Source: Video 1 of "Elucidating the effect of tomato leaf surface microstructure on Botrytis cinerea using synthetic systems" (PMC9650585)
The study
The authors cast the silicone rubber PDMS either as a replica of the underside of a tomato leaf or as a flat sheet of the same chemistry, put conidia (spores) of the grey mould fungus Botrytis cinerea on both, and test whether surface shape alone affects the fungus.

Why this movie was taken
It is one of two time-lapse movies, one apparently for each surface. The file has no descriptive caption; no leaf pattern is visible, so it is most likely the flat PDMS control. Isolate Bc-16, unstained, in a drop of water with glucose and phosphate (10 µl at 100,000 conidia/ml). Single-panel bright field, no fluorescent marker, no printed clock or scale bar. The captured field is given as 1715 x 1447 µm. The text says 18 h of filming with an image every 15 min; the number of distinct frames does not match this exactly, so the interval is uncertain.

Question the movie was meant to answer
What do the conidia do over time on this surface, and if any grow, when, where and in what direction?

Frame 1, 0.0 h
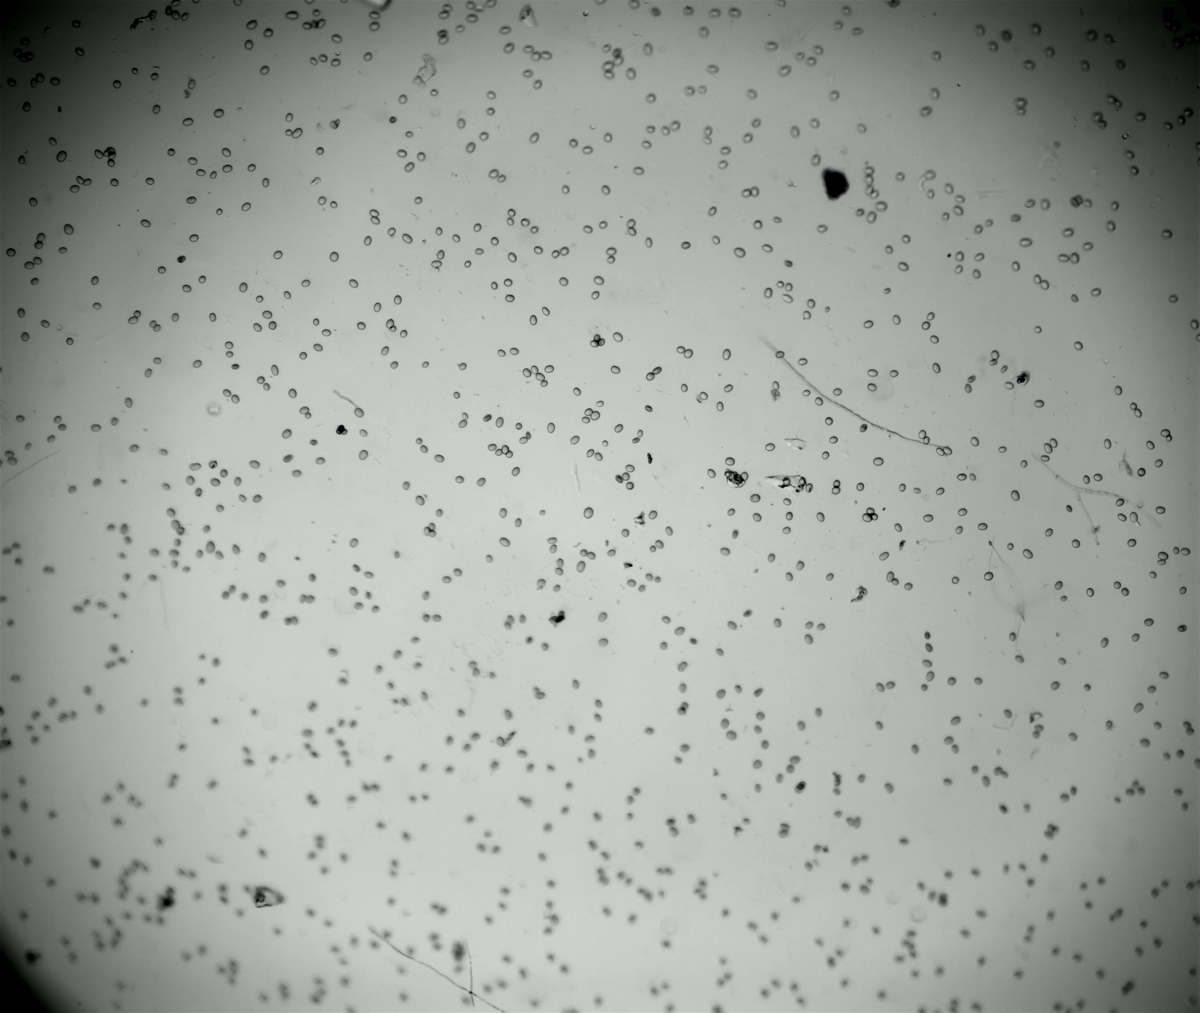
Each small oval is a conidium of *Botrytis cinerea*, a dispersal cell holding several nuclei and enough reserves to start growth inside a tough wall. In other work its germination depends on both nutrients and surface: sugar works well on a hard surface, and a hard hydrophobic surface can be enough even without food (PMC3032640). The spore then fixes a growth axis and pushes out a germ tube, whose tip extends as secretory vesicles deliver new wall and membrane. On a host, the tip may form an appressorium-like swelling, or older hyphae a branched infection cushion. PDMS supplies hardness and hydrophobicity but no plant chemistry. This field shows none of the leaf relief visible in the companion movie, so here the fungus has glucose, phosphate and contact to act on, without ridges to guide it.

Almost the whole population is still at rest. Nearly all of the roughly 900 conidia are smooth ovals about 10–15 µm long, lying singly or in pairs and small clusters; toward the lower part of the field defocus would hide a very short tube. At least two spores already carry an outgrowth, one a short peg of about 10 µm and one a curved tube of a few tens of micrometres, so a few spores may have begun before filming. A few long threads, one over 200 µm, are too long to be new germ tubes and are probably carried-over hyphal fragments or fibres. One shorter thread touches a conidium, and whether they are connected is unclear.

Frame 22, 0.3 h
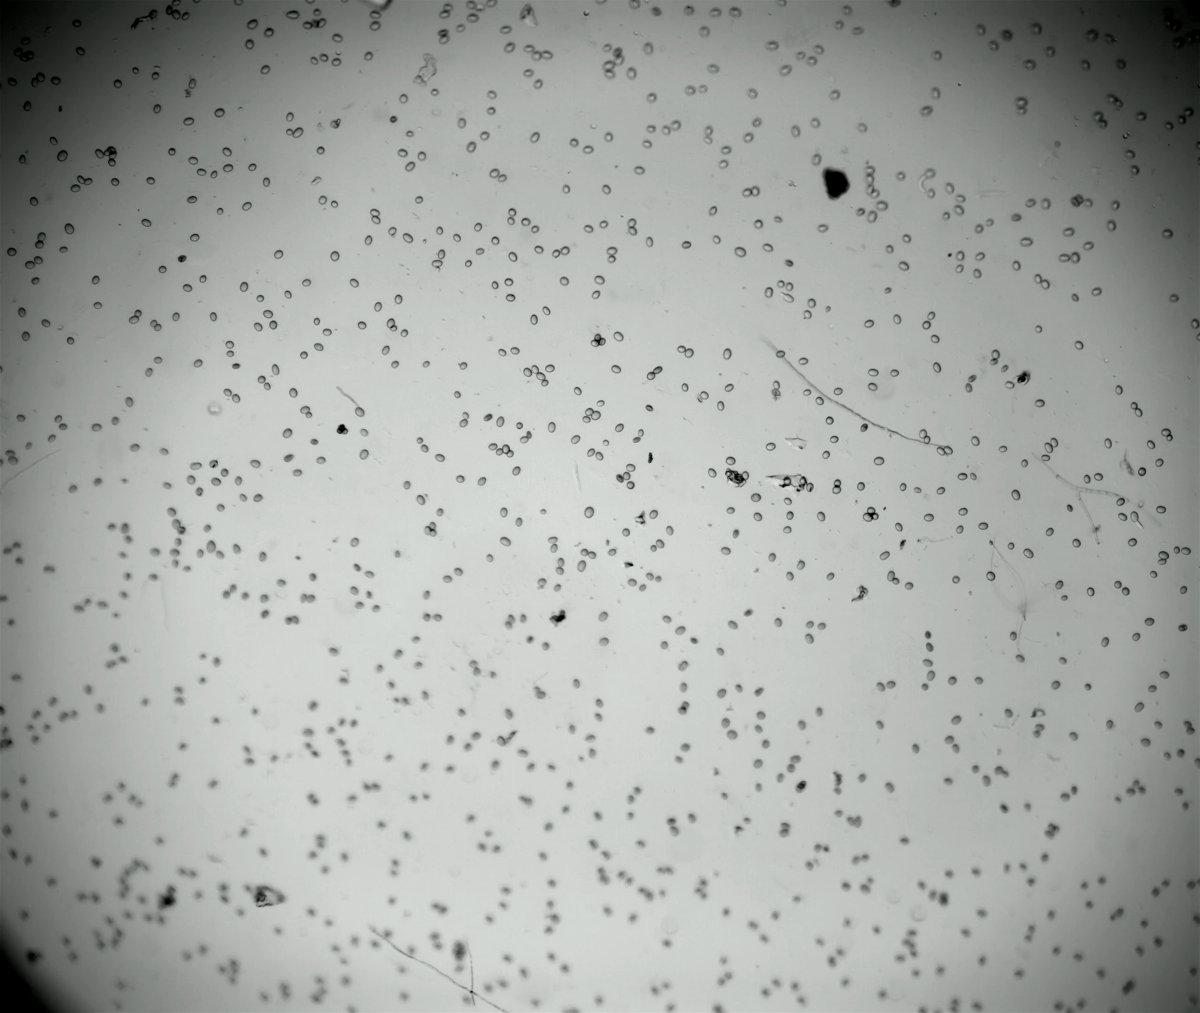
Germination has begun, but in only a few spores: within the first quarter hour the conidium that started with a short peg has extended it to about 15 µm, another lengthens its curved tube toward a neighbouring spore, and a third has a short new tube. Steady extension from a fixed base is how a germ tube grows, by adding wall and membrane at its tip, so these are living early germinators and not debris. They probably began their lag before filming, or had lower thresholds for sugar and contact.

Nearly all other conidia remain smooth ovals without measurable swelling. They must first take up water, sense sugar and restart protein synthesis before building new wall, and bright field would not show that. They also keep their places and neighbours, so they have settled. In other work, *B. cinerea* conidia first stick weakly to surfaces and more firmly once a germ tube emerges and secretes a sheath (PMC3032640); weak attachment would fit here, though settling in still water would look the same. The short thread touching a conidium has only shifted its free end slightly without clearly lengthening.

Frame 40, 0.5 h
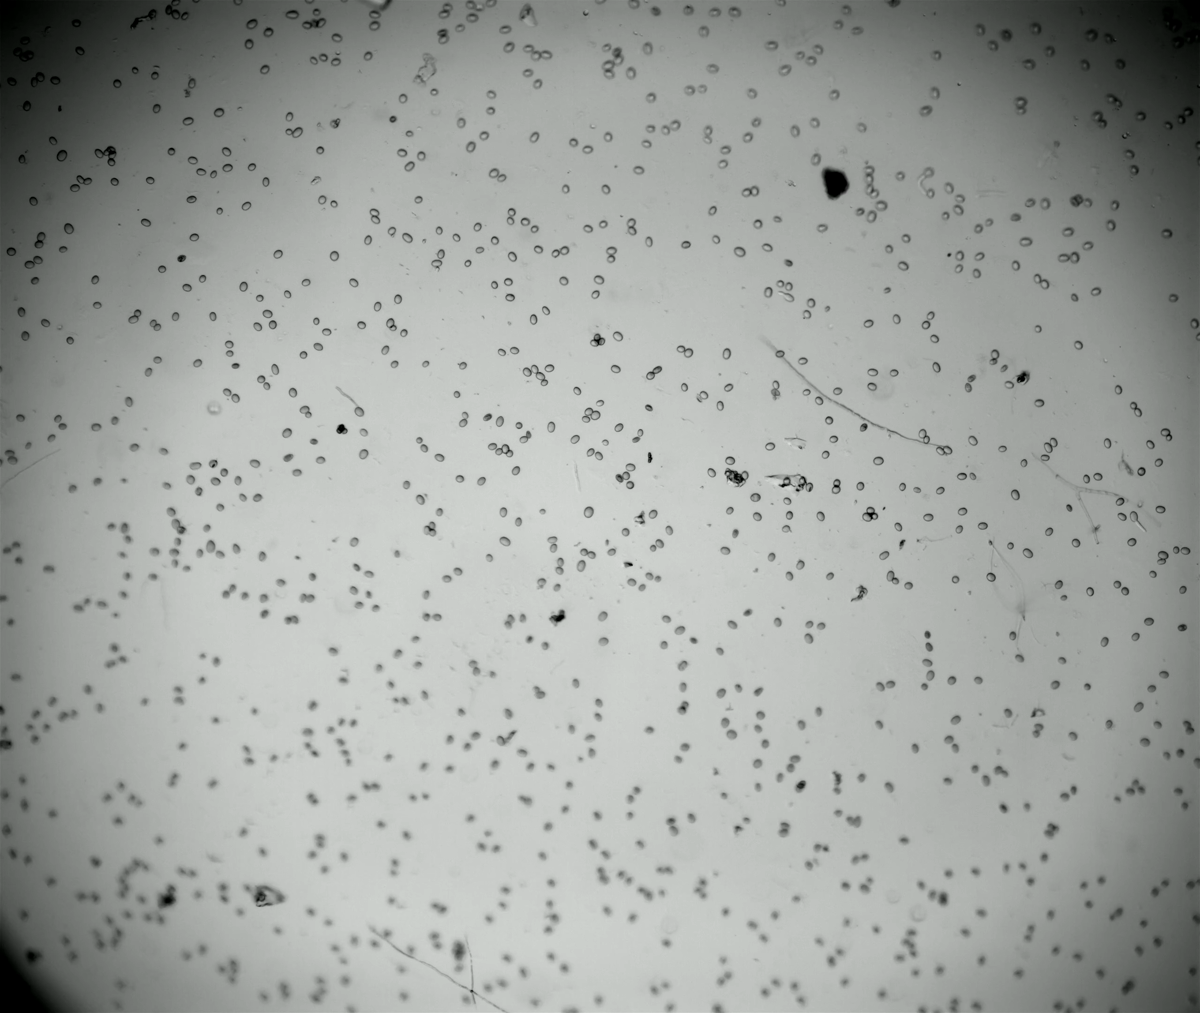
The few early germinators keep growing while almost all conidia stay dormant. At half an hour the leading germ tube is about 20 µm long and has gained a few micrometres in this interval, the curved tube has almost reached its neighbour, the third tube has lengthened, and one more spore shows a first bulge at its side. That bulge is the moment polarity becomes visible: secretory vesicles start converging on one patch of the cell surface.

The rest keep smooth oval outlines without measurable swelling, each beside the same neighbours. Half an hour is short for this fungus; on another hydrophobic film, germinated *B. cinerea* conidia were collected after 3 h (PMC3485016). The quiet majority therefore says nothing yet about whether the surface favours or hinders germination. The long threads have neither lengthened nor branched, which supports reading them as inert fragments or fibres. In the blurred lower part, a bulge of a micrometre or two would still be missed.

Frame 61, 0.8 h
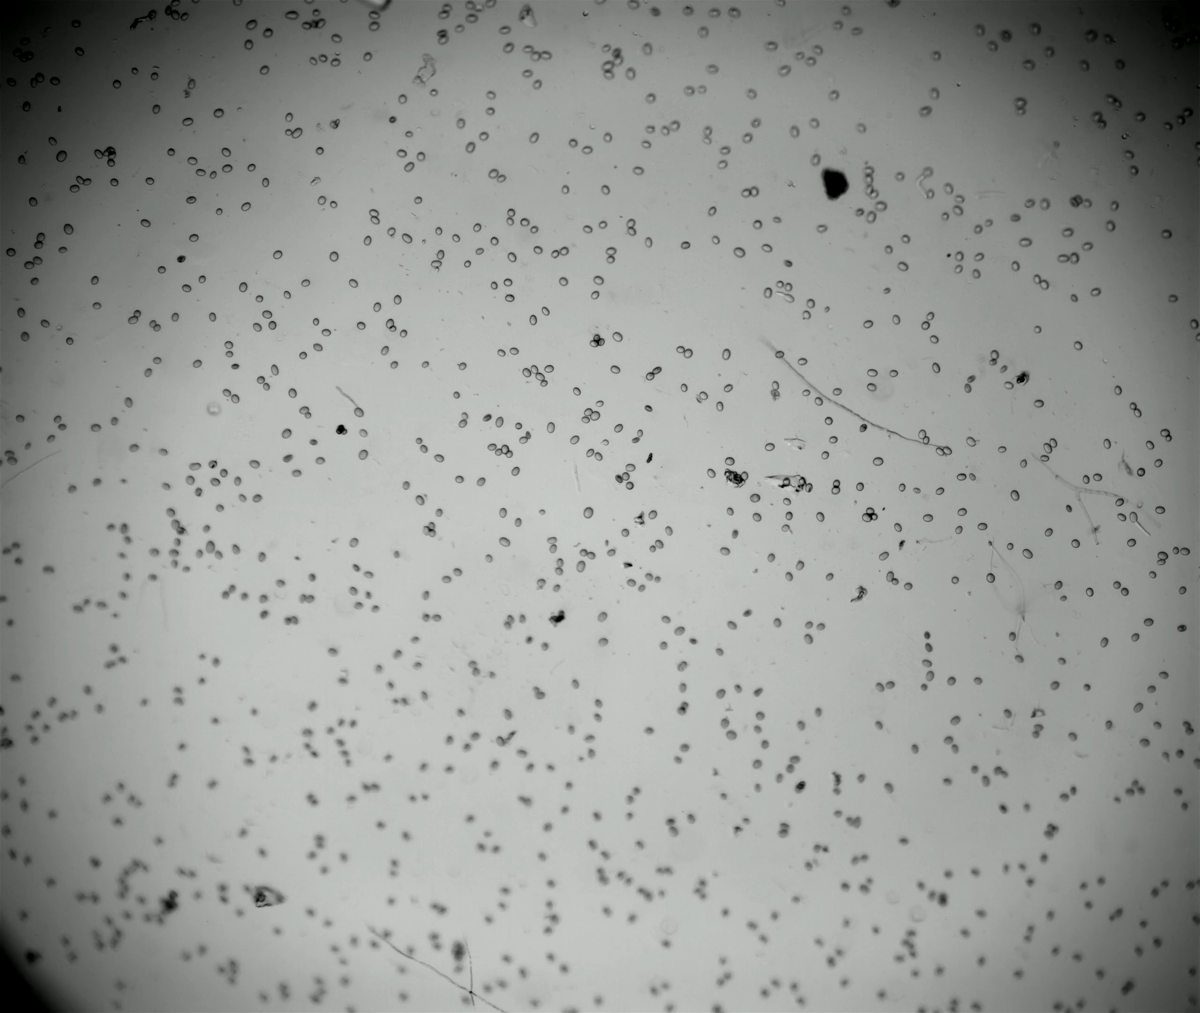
Germination is recruiting its first additional spores at about 0.8 h. The leading tube now reaches about 25–30 µm, the curved tube has grown as far as the conidium beside it, and several more spores, singles and members of pairs, have put out small pegs. Only about seven of roughly 900 conidia show growth, under one in a hundred, so this is a leading minority and not a population-wide start. A spread like this probably reflects differences between spores in reserves, hydration or sensitivity to sugar and contact.

All other conidia keep smooth oval outlines and the same neighbours. Underneath, they are probably taking up glucose, mobilising reserves and making the proteins needed to polarise, but none of that shows in unstained bright field. Early starters occur both alone and beside neighbours, so crowding has no obvious effect yet. The long threads remain unchanged in length and branching, which again fits inert fragments or fibres. In the blurred lower part a very short tube could be missed.

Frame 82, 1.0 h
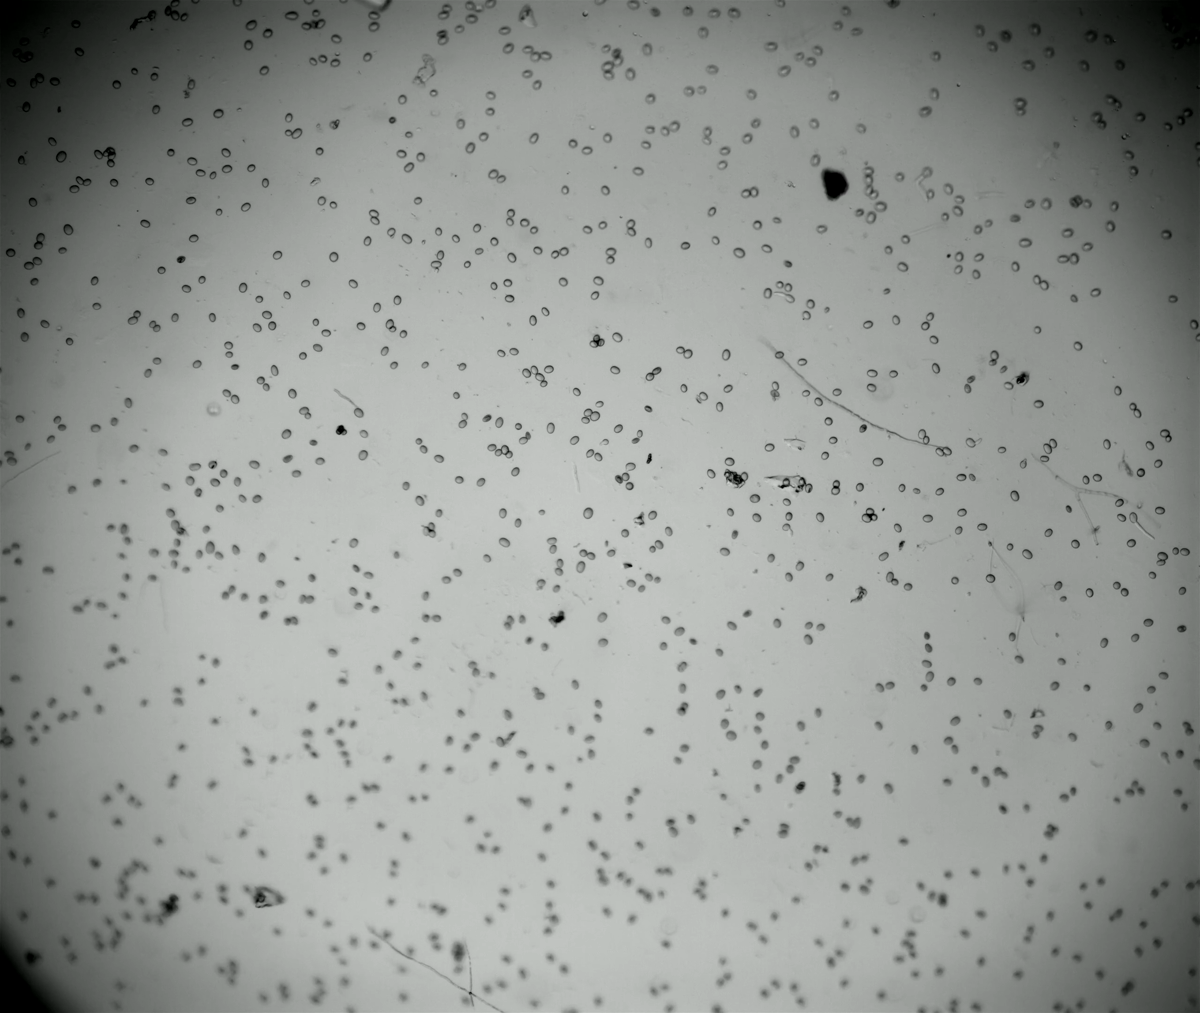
A small leading group is now clearly germinated at about 1 h, roughly ten spores or about one in a hundred. The longest of their straight tubes has grown steadily since the start at about 25 µm/h and is now near 35 µm, while spores that were bare half an hour ago carry tubes of about 5–15 µm, including one in a tight cluster. Such constant extension means vesicle supply to the tip is already established, while the remaining conidia are still smooth ovals in their lag.

At least one germinating spore has shifted a few micrometres toward its neighbour as its own tube lengthened. The tube probably pushes against the surface and moves its own spore, which suggests that attachment to the PDMS is still weak. Spores that have not germinated keep their places. The short thread touching a conidium has again swung its free end slightly without clearly lengthening, unlike the true tubes, which supports a loose inert filament. In the blurred lower part, the first bulge of a tube could still escape notice.

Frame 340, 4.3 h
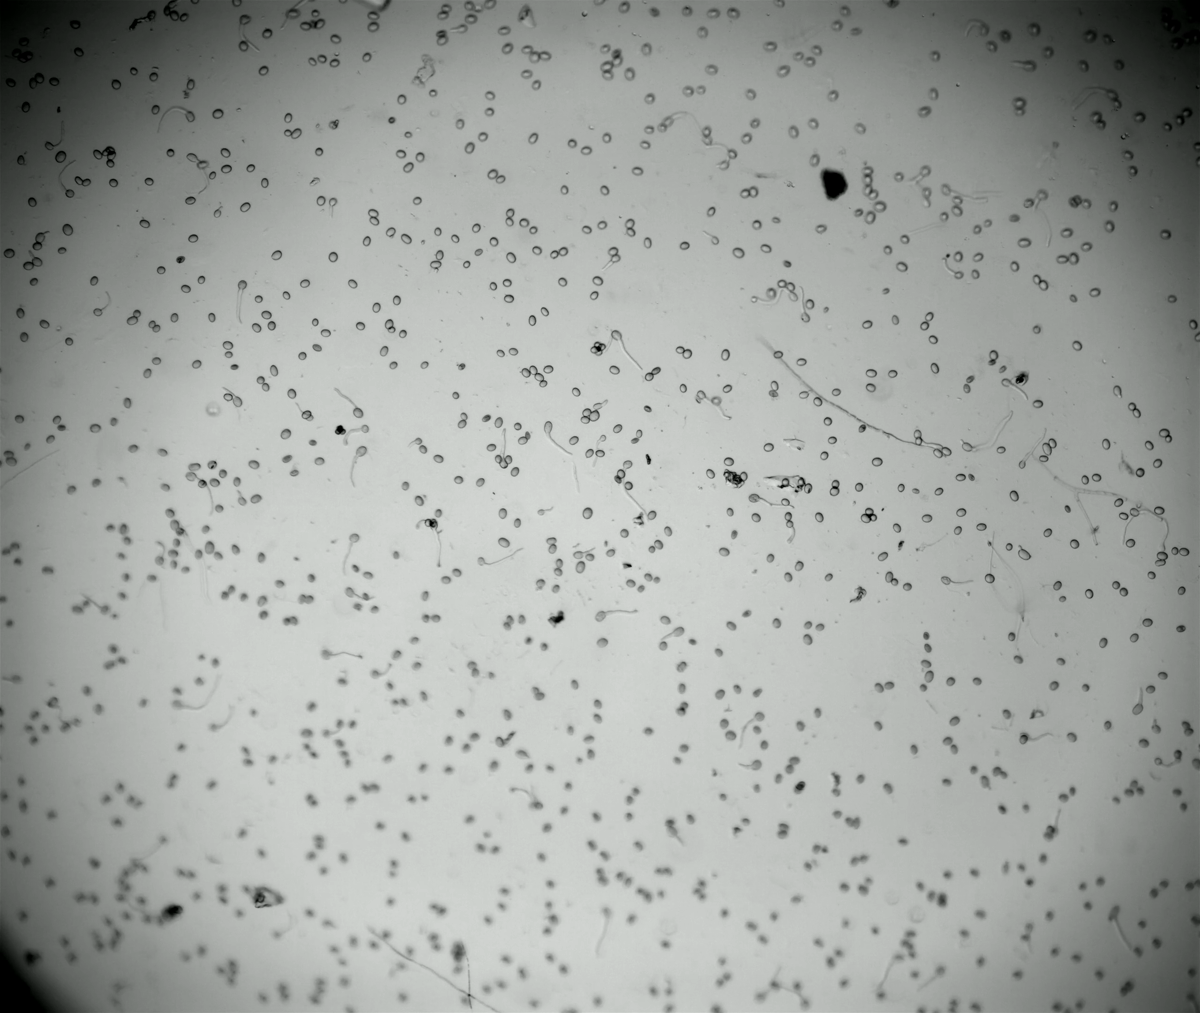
Germination has spread from about one spore in a hundred at 1 h to about one in eleven by 4.3 h, roughly 90 germ tubes in the field. New tubes appeared throughout this interval, many of them by 1.5–2.3 h, so the spores start one after another and not in a single burst. Most carry one tube about 25–60 µm long, with a median near 45 µm, and traced tubes lengthen at very roughly 20–25 µm/h, as expected if secretory vesicles add wall and membrane at the tip. The other spores remain smooth ovals of unchanged size.

The tubes point in all directions, some straight and others gently curved, and arise from both single and clustered spores. Among 56 tubes whose spore and tip could be identified, headings were not significantly biased, which fits a surface without relief. A few spores have been nudged or turned as their tubes lengthened, so their attachment is still weak, although most hold their places.

The uneven start probably reflects differences among spores in reserves or sensitivity to sugar and contact, though self-inhibition cannot be excluded. No appressorium can be resolved at the tips, and the long original threads have not grown.

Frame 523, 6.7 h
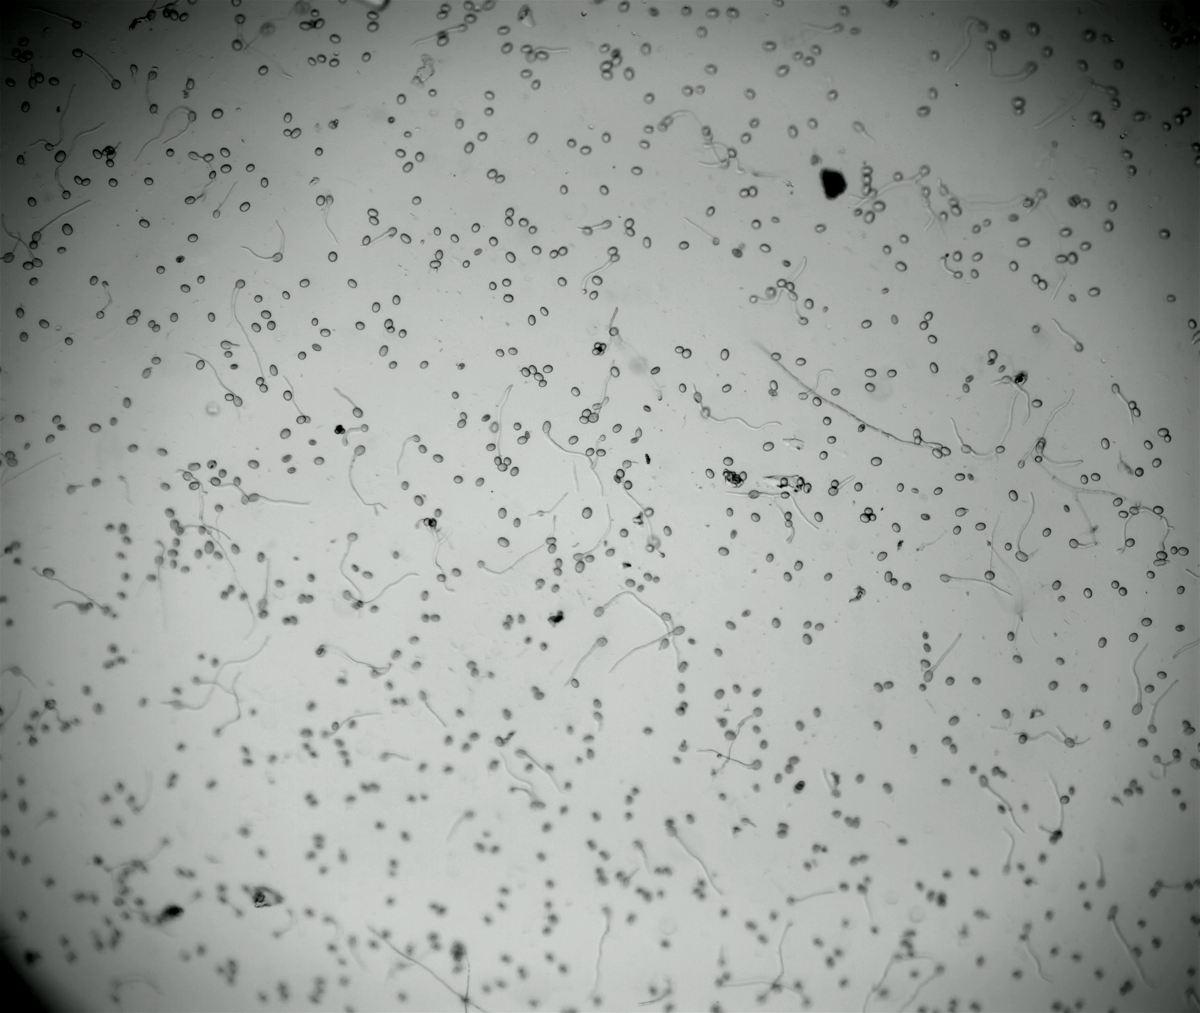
Germination is still recruiting new spores while the first germ tubes keep elongating into short hyphae. Additional conidia have put out tubes since 4.3 h, some short and recent, and in the sharply focused parts about one spore in six now has one; most remain bare ovals. Several early tubes have grown from about 50 µm to 95–190 µm, roughly 20–55 µm/h, so some exceed the earlier rate. Faster supply of vesicles to the tip, fed by glucose uptake, would explain this.

One tube split into a small fork at its tip between 5.7 and 6.2 h, and the prongs have since thickened more than they have advanced. This is either early branching or the start of a lobed contact structure. At least one spore has sent out a second tube from another site on its wall. Some tubes have swung or bowed since 4.3 h, so they are not glued down along their length. Headings remain mixed, with tubes curving, crossing and meeting neighbouring spores. Whether any of these contacts are fusions cannot be told here, and no simple swollen appressorium is resolvable.

